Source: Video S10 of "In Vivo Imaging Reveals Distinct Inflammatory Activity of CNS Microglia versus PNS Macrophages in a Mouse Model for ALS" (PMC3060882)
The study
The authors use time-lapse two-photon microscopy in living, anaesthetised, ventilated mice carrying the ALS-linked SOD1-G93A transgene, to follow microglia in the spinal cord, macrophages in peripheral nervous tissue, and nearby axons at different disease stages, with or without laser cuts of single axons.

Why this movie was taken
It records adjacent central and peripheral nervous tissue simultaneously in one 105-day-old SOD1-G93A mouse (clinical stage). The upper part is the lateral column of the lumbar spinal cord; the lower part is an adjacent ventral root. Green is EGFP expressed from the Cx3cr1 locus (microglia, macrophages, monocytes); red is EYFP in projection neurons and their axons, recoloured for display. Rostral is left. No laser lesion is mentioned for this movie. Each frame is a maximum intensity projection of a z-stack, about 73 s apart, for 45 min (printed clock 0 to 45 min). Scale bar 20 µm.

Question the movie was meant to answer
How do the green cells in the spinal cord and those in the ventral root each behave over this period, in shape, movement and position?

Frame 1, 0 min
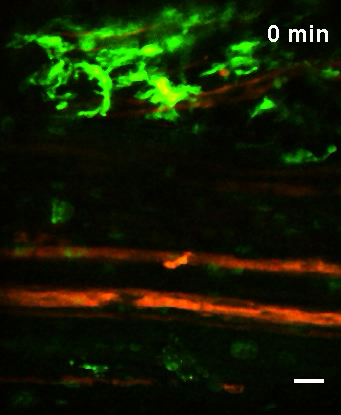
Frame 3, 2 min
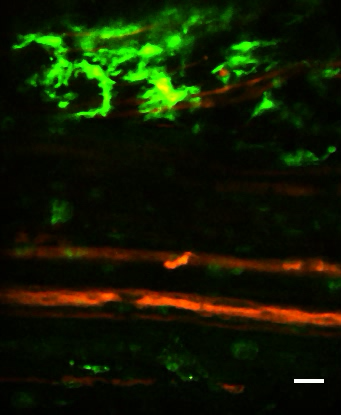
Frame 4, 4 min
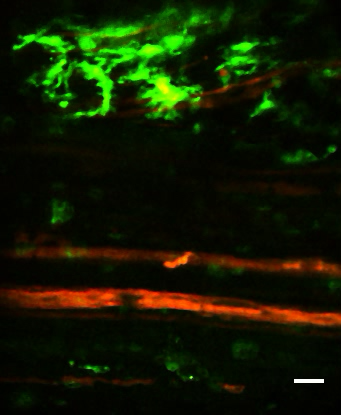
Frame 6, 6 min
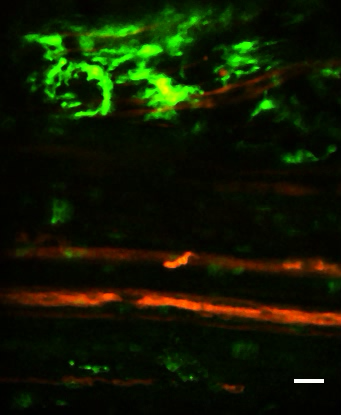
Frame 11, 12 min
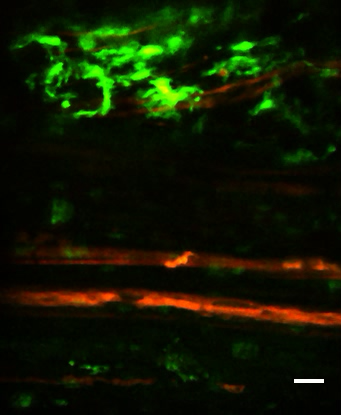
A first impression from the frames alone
Reactive cord microglia remodel every minute while root macrophages in the same recording stay almost still. Seen: cord cells extend, retract and regroup processes within one to three minutes around fixed bodies, while the dim root cells keep position and mostly keep outline for 45 min. The two groups share animal, anaesthesia, laser and clock, so generally poor physiology cannot explain the stillness of the root. Known: both express EGFP from Cx3cr1, and reactive microglia are often assumed to be sluggish. Inference: local tissue signals, matrix or activation state set motility, and thick, reactive-looking cells need not be immobile. The macrophages are dim, so fine processes could be missed.

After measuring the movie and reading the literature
Spinal microglia move; neighbouring root macrophages barely do
In one diseased mouse, most measured groups of immune cells in the spinal cord reshaped faster than the seven green objects measured in the adjacent nerve root, which is what the source paper made this movie to show; one large root cell did rearrange slowly.

First, what cannot be settled. Only one movie and one animal show cord and root together, so the contrast cannot be repeated here. No membrane label, wild-type root or check of root health is available, so fine hidden processes, local damage and every proposed cause remain untested.

What is seen: cord cells push out, withdraw and regroup processes between successive 73-second frames, while most green root objects keep position and outline. Comparing equal-area masks separately before and after the intensity jump at frame 20, four of five cord regions turned over more per frame (0.23-0.37) than all seven root regions (0.06-0.19). Dimming cord cells to root brightness left their turnover nearly unchanged, and motionless copies gave about 0.10 with no growth, so dimness alone does not make the difference among structures bright enough to be recorded.

Several measurements count against a clean split. The star cluster, saturated, turned over only 0.15-0.17 per frame, like the large root cell. The lower-right cord region is so dim that its value is mostly noise. At a lower threshold, two axon-adjacent root objects match or exceed the left cord cluster (0.18-0.20 against 0.18). Edge displacement per frame overlaps (cord 0.18-0.37 µm, root 0.09-0.22 µm), since compact cells have less edge. And one large granular root cell changes slowly: it shifts its granules, grows a small extension late, and reaches 0.31-0.37 over 12-18 minutes in the second half, inside the cord range. An elongated root cell reached 0.41 over 30 frames, but only across the jump; within halves it stayed at or below 0.31, so I no longer count it.

The shared animal, laser and clock exclude failing whole-animal physiology as the reason. They do not exclude local root trouble, nor show that signals, matrix or activation state set motility; that remains inference.

The paper already reports the finding. The movie legend contrasts spontaneous microglial activity and cluster formation with 'minimal morphological movements of macrophages', and the title announces the difference. Fig. 1G shows day-105 cord microglia slower than control but still moving at 1.29 µm/min; Video S6 shows active ameboid cells; Fig. 4 shows foamy macrophages that do not react to a cut. All six figures were viewed. Left over is a root turnover number and one slowly changing root cell, which 'minimal' already allows.

Verdict: a mostly real, graded difference in one movie, somewhat overstated by the first reader and already published as this movie's purpose.

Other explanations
1) Dimness hides root motion: about 20% as a contributor, 5% as the whole story. For: thin root processes could be below detection. Against: cord cells dimmed to root level keep their turnover.
2) Geometry: about 45% as a contributor. Compact cells have less edge, and edge displacement overlaps between tissues. Against: most root regions also accumulate little change with time.
3) Local root damage or poor perfusion: about 10%, untested. The shared animal and clock exclude only a whole-animal failure.
4) Some green root objects are autofluorescence, debris or axon bleed-through: about 25% for some objects, highest for the two beside axons. Subtraction changed the first four cells little.
5) Drift, focus or the frame-20 jump produces the contrast: under 5%. It persists within each half and motionless copies are flat. Focus may explain the lower-right cord region, and fading part of the elongated root cell's change.

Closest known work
Nearest: PMC3060882 (source, passages read). Same finding, same movie. What is left: a turnover number for root cells, a signal-matched check, and one slowly rearranging root cell.
PMC3428282 (passages read): later imaging of SOD1 cord microglia; no root comparison in those passages.
PMC2825214 (passages read): macrophages accumulate in ventral root of SOD1 rats; fixed tissue, no motion.
PMC7242366 (passages read): nerve macrophages share features with activated microglia by gene expression; no live motility in those passages.
PMC4073275 and PMC2857828 (abstract openings only, not opened): zebrafish brain macrophage/microglia dynamics; spinal microglia in slices.

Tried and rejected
Raw frame correlation: dim cord cells score low from noise alone. Bottom-strip registration: pinned at zero by the burned-in scale bar, redone without it. One script crashed on the scale-bar crop, fixed. Cross-movie turnover: descriptive only, as interval, zoom and brightness differ. My earlier claim that two root cells reach the cord range: narrowed to one after splitting at frame 20. Literature searches found no other live cord-versus-root comparison.

